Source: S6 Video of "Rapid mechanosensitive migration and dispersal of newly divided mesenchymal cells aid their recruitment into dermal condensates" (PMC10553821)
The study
The authors film cells in cultured embryonic mouse and chicken skin, to learn how individual cells behave through the cell cycle, in the mesenchyme (future dermis) and in the overlying epithelium.

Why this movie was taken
It is part of the description of cell shape and position around division, here in the epithelium. It shows a peridermal cell (periderm: outermost epithelial layer) in an E13.5 mTmG mouse skin explant. TAT-Cre recombinase was injected to switch on membrane-localised GFP (green) in only a few cells; the surrounding cells are present but not visible in green. The skin was on a filter in culture medium, with no stretch or drug treatment stated for this movie. Confocal imaging, single field, one green channel; the paper describes the related stills as single planes. One frame every 10 min, 40 frames; printed clock (h:min:s) runs from 00:00:00 to 06:30:00. Scale bar 50 µm.

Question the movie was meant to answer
How do the shape and position of a labelled peridermal cell, and of any progeny, change over the hours filmed?

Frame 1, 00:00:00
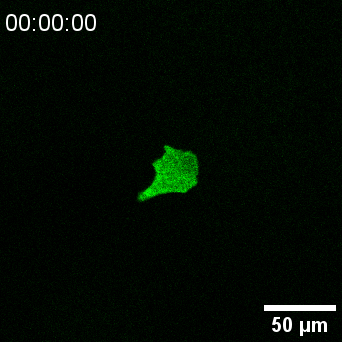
The periderm is the flattened outer layer of the embryonic epidermis. From other work, its cells are tightly connected, cover the skin while it stratifies and are lost before birth; it is often called one cell thick, but two layers are reported in mice (PMC10801484). Its cells are presumably joined by adherens and tight junctions, neither of which is labelled here. In many epithelia a dividing cell rounds up as its actomyosin cortex stiffens, splits, and its daughters respread while holding on to their neighbours. A flat surface cell must do this without opening the barrier, and the movie probes how its shape and position, and those of any daughters, change over hours. Cre recombination in only a few cells lets membrane GFP reveal one cell's full outline inside an otherwise unseen sheet.

The cell is now spread and undivided, most likely in interphase. Its body is about 30 µm across, and membrane GFP covers its whole face rather than only a rim, as expected if the optical plane grazes the membrane of a thin, flat cell. Its outline has pointed corners joined by partly concave edges, probably where unlabelled neighbours press or pull at shared junctions. One corner extends as a tapering arm of roughly 15 µm, which could be a stretched attachment or an active protrusion; one frame cannot tell. A dimmer patch lies at the end opposite the arm. It could mark the nucleus, but it sits against the cell's margin, so a slightly tilted cell leaving the optical plane is at least as likely.

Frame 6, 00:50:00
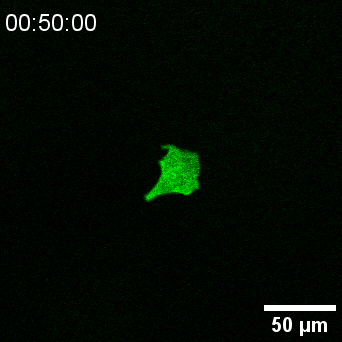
The cell is slowly drawing in its arm side while staying spread and undivided. Over 50 minutes the arm tip and the nearby side corner both move about 4-5 µm toward the body, and the arm becomes slimmer. The opposite edge hardly advances, so the cell narrows slightly rather than migrating as a whole. This slow pace suits actomyosin contraction with gradual remodelling of junctions, though unlabelled neighbours could equally be pushing in. The arm therefore looks more like a shrinking attachment than an advancing protrusion.

The cell also grows a thin, hooked process a few micrometres long from the corner farthest from the arm. It could be an active protrusion or a membrane tether left as the edge beside it pulls back. The edge opposite the arm changes from rounded to nearly straight between sharper corners, which suggests tension between junctions. Mitotic rounding would smooth these corners, so the cell is probably still in interphase. The suspected nuclear oval is no clearer, and that reading remains tentative.

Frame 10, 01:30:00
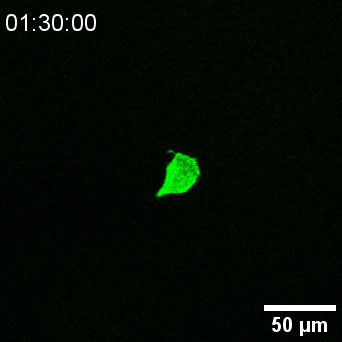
The cell is now contracting as a whole and beginning to round, with its arm side leading. The arm tip retreats about 8 µm in 40 minutes, roughly twice the earlier pace. The edge beside the hooked process also draws in by about 6 µm, while the far edge holds its place and changes from cornered to smoothly convex. Membrane GFP brightens steadily as the outline shrinks, as expected if the same membrane is packed into a smaller, thicker cell, though a shift in height relative to the focal plane could add to this.

The hooked process thins to a faint strand as its corner withdraws, which favours a retraction fibre over an active protrusion. The cell probably keeps some attachments there and at the arm.

The loss of corners weakens the earlier interphase reading. Cortical tension before mitosis is a good candidate, but extrusion, death or squeezing by unlabelled neighbours would look similar so far. No division is visible.

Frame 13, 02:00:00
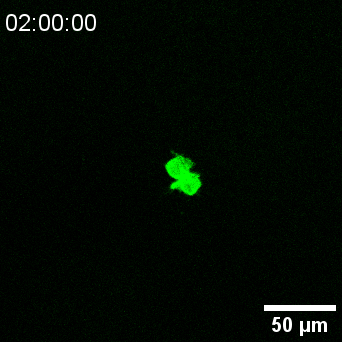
The peridermal cell divides. By 01:40 it has compacted to a body about 21 by 26 µm while still gripping its arm and retraction fibre. By 01:50 a cleavage furrow has pinched it into two lobes, so furrowing took less than one 10-minute interval. This makes the earlier shrinkage mitotic rounding, not death or extrusion. Rounding looks incomplete, although a brief rounder stage could fall between frames.

The daughters lie side by side in the same optical plane, so the spindle probably lay parallel to the skin surface, keeping both in the periderm. The division axis runs roughly across the arm's axis. One daughter inherits the arm, shortened by about 11 µm and then steady; the other keeps the thin fibre. These persistent attachments could guide respreading.

By 02:00 the daughters remain broadly apposed, with faint, feathery edges that hint at early respreading. A contractile actomyosin ring presumably drove the furrow, but neither it nor final separation is resolved here.

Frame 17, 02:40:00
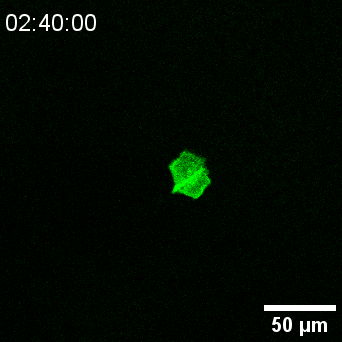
The two daughters are flattening again and building a long shared border, so they remain adjoining sisters in the same optical plane. The furrow clefts fill in over the first 20 minutes, and by 02:30 a nearly straight interface stands out, almost 30 µm long including the arm, where the waist at 02:00 was about 13 µm. Both sisters carry membrane GFP, so their apposed membranes add up to a bright line. Adherens and tight junctions are probably assembling there, though neither is labelled.

The sisters spread unequally. At 02:00 they covered similar areas, but by 02:40 the one with the retraction fibre covers about 440 µm² and the other about 320 µm². Their visible size difference therefore arises mainly during respreading, although volumes are not measured.

Membrane GFP dims across both faces as they spread, reversing the mitotic brightening and fitting a thinner, less folded surface. Angular corners return, suggesting that cortical tension is relaxing and that neighbours pull on the outline again. The larger daughter's corner advances to meet the retraction fibre, supporting its role as a guide for respreading. The interface now runs into the arm, so the outline alone no longer shows which daughter bears it, but nothing detaches it from the one that inherited it.

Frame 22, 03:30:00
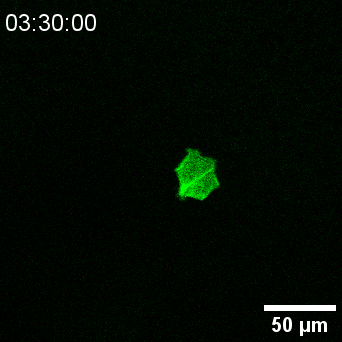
The sisters are settling into their places: respreading has slowed, and they are now mainly refining their outlines and shared border. Together they enlarge only from about 29 by 34 µm to 31 by 36 µm, while staying flat and side by side. By about 03:00 the notch where their border meets the edge opposite the arm has largely filled. The border then thins to a sharper line running almost from edge to edge, probably as overlapping or ruffled membranes become an orderly lateral contact.

The larger sister pushes out a blunt, feathery lobe at its corner farthest from the border, and the edge beside it becomes concave. This suggests local protrusion between points held by neighbours, although neighbours could be pulling the corner out. The arm broadens into the pair's body, with a faint fringe beyond its tip by 03:30, so its base seems to be respreading.

Most corners also shift about 5 µm the same way. The very faint signal around the pair, probably from unlabelled tissue, moves about 4 µm in broadly the same direction, so most of this shift is tissue or explant drift rather than migration.

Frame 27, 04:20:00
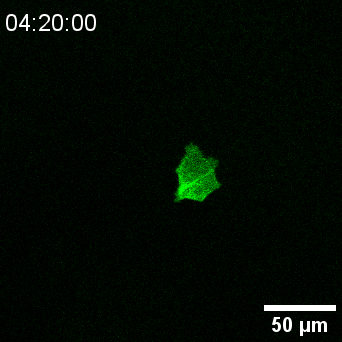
The sisters are still respreading, but now through local outgrowth at a few corners, nearly all of it in the larger sister, which gains about 14% in area while the smaller hardly changes. The larger one pushes its feathery lobe about 4 µm outward, mostly by 03:50, after which the ragged tip holds its position while changing shape. Its neighbouring corner on the side away from the arm becomes a second frayed lobe, and the edge between the two becomes more concave. Ragged, fluctuating margins favour actin-driven protrusion, perhaps over or under unlabelled neighbours, with the recessed edge held by junctions; pulling by neighbours is not excluded.

The arm tip also re-extends about 3 µm, mainly after 03:50, partly reversing its retraction before division. The corner opposite these lobes stays almost fixed, so this is anchored spreading rather than migration or the drift seen earlier.

Membrane GFP falls by about a quarter in the larger sister, especially in its lobes, but by less than a tenth in the smaller. Further flattening of the larger sister could contribute. However, the signal fades toward the lobed side, much the same side on which the mother cell was already dimmer, and this gradient is steepening, so an increasing tilt of the tissue out of the optical plane explains it at least as well. Their shared border persists, keeping the sisters adjoining.

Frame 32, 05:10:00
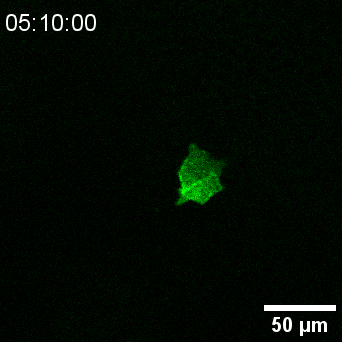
The larger sister keeps respreading at its frayed edge, now mainly by filling the space between its two lobes. The lobe on the side away from the arm gains about 3 µm beyond a slight shift of the whole pair. From about 04:50, the recess between the lobes fills with faint membrane GFP, while the older lobe gains no ground and narrows to a slimmer tip. Outgrowth has therefore moved sideways along this margin. My suggestion that junctions held the recessed edge now looks weaker: either that edge was merely slower, or its attachments have remodelled. The dim signal fits a very thin, actin-driven sheet, although this side is also where the tissue seems to leave the optical plane, and neighbours could still be yielding or pulling.

The arm now clearly belongs to the smaller sister, because the shared border reaches the pair's outline beside the arm's base rather than running along it. It tapers as the edges beside its base become concave, probably under tension at an anchored tip.

The sisters remain adjoining. Their border fades from the arm end toward the lobed side, but the faces beside it fade too, and it still stands about 40% above them along its whole length. This is a gradual loss of signal with position, as tilt would give, rather than loss of contact.

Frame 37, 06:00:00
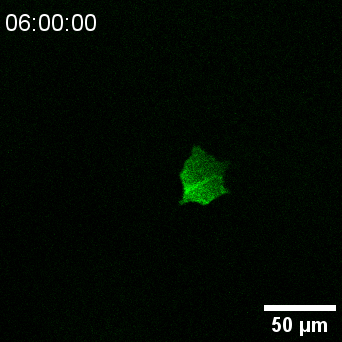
The sisters have nearly finished respreading and are now remodelling individual corners. The larger one gains almost nothing beyond the pair's shared shift of about 2-3 µm, and its two frayed lobes and the faint sheet between them largely persist, so outgrowth there has stalled, perhaps against resisting neighbours. The smaller sister now extends its corner farthest from the arm by about 2 µm beyond that shift, mostly by 05:40, drawing it into a point flanked by concave edges. That shape suggests a junction under tension, though active protrusion is possible.

The arm slims, and from 05:30 its tip pulls back about 2-3 µm, undoing its earlier re-extension. This attachment is therefore dynamic, not a fixed anchor, perhaps as neighbours remodel around it.

The shared border stays continuous. Its end away from the arm stands out least around 05:20-05:30, about a quarter above the faces beside it, and is again about 40% above them by 06:00, so this is a passing loss of contrast rather than separation. The sisters remain flat and adjoining four hours after cleavage.

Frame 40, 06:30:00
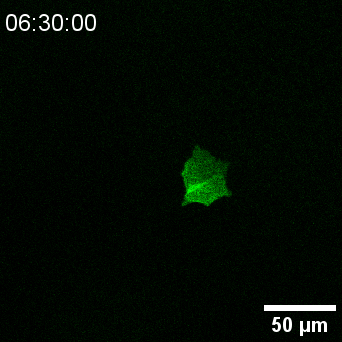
The sisters hold their places as a flat, adjoining pair, and only their junctional corners are still being remodelled. From 06:20 the arm widens at its base, changing from a slim stalk into a short, triangular corner. The smaller sister's edge beside it becomes a smooth concave arc, as expected of a contractile edge strung between anchored corners, though a bulging neighbour could produce the same curve. The smaller sister's corners shift about 2 µm together while the larger sister's outer lobes barely move, so this is slight local shear or drift rather than migration. Net spreading has essentially stopped.

The shared border stays bright near the arm and is fainter toward its other end, where the faces beside it are dim as well, so the fading follows the brightness gradient across the pair and does not suggest separation.

Over the movie, one flat cell contracts, divides in the plane of the sheet and gives two daughters that respread and remain neighbours for over four hours. Barrier integrity and final abscission were not visible.

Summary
The periderm must accommodate division without opening the sheet that covers the embryonic skin. Here one flat, cornered cell (00:00) drew in its arm and then contracted as a whole from about 01:00. Its membrane GFP brightened as its footprint fell to about half by 01:40-01:50. This was mitotic rounding, probably by a stiffening actomyosin cortex, but it looked incomplete: the cell kept its arm and a thin retraction fibre. A cleavage furrow appeared by 01:50. The two daughters lay side by side, so the spindle was probably parallel to the skin surface.

By 02:30 the sisters were flattening and shared a long straight border, where junctions presumably formed. They were nearly equal at cleavage, but one respread more and was about a third larger by 02:40. It then sent out ragged lobes and a faint sheet, probably actin-driven, until about 05:10. After that, net spreading stalled while corners and edges kept remodelling. At 06:30 the sisters were still flat and adjoining. Unlabelled neighbours could have driven some of these shape changes.

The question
The movie answers this partly. Shape is clear for this one cell: flat and angular (00:00), contracting but still attached (01:30), compact (01:40), two-lobed (01:50), then two flat, angular sisters with a shared border (02:30 to 06:30).

Position is less certain. The sisters remained next to each other for over four hours. The pair ended about 22 µm from the mother's starting place in the field, but the very faint signal around it moved roughly 17-19 µm in broadly the same direction, fastest at the same time (about 01:40 to 03:20) and pausing with it near 04:00. Most of the displacement is therefore drift of the tissue or explant, not migration; part of the rest comes from losing the arm and growing lobes. One optical plane suggests that both sisters stayed at the surface, but does not show depth. Abscission and barrier integrity were not seen.

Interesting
1. The cell did not divide along its long axis. The lobes (01:50) lay about 80° from the mother's early long axis, which includes the arm (00:00), and about 55° from that of the weakly elongated cell just before furrowing (01:40). In E15.5-16 mouse basal epidermis, planar divisions are reported to follow the long axes of neighbours (PMC5431842); whether periderm does so is unknown. The geometry is clear, but one cell sets no rule. Test: image spindle, junctions and neighbours in many divisions.

2. After correction for the drift, the sisters re-covered about two-thirds of the mother's footprint, most of it by 03:30, and exceeded it where the larger sister's lobes grew. Cultured epithelial cells respread along retraction fibres to re-occupy the mother's footprint (PMC7614879), and here one corner met the fibre (02:30). The combined area at 06:30 (about 1,000 µm²) matched the mother's, so division added cells but little or no area. Confidence is moderate, because the drift was read from a faint signal of unknown depth. Test: track neighbours through membrane Tomato and measure volumes.

3. Membrane GFP faded increasingly toward the lobed side, much the same side on which the mother was already dimmer. I read this first as thinning of the larger sister, but a growing tilt of the tissue fits at least as well, and bleaching may add to it. Test: record full depth stacks.

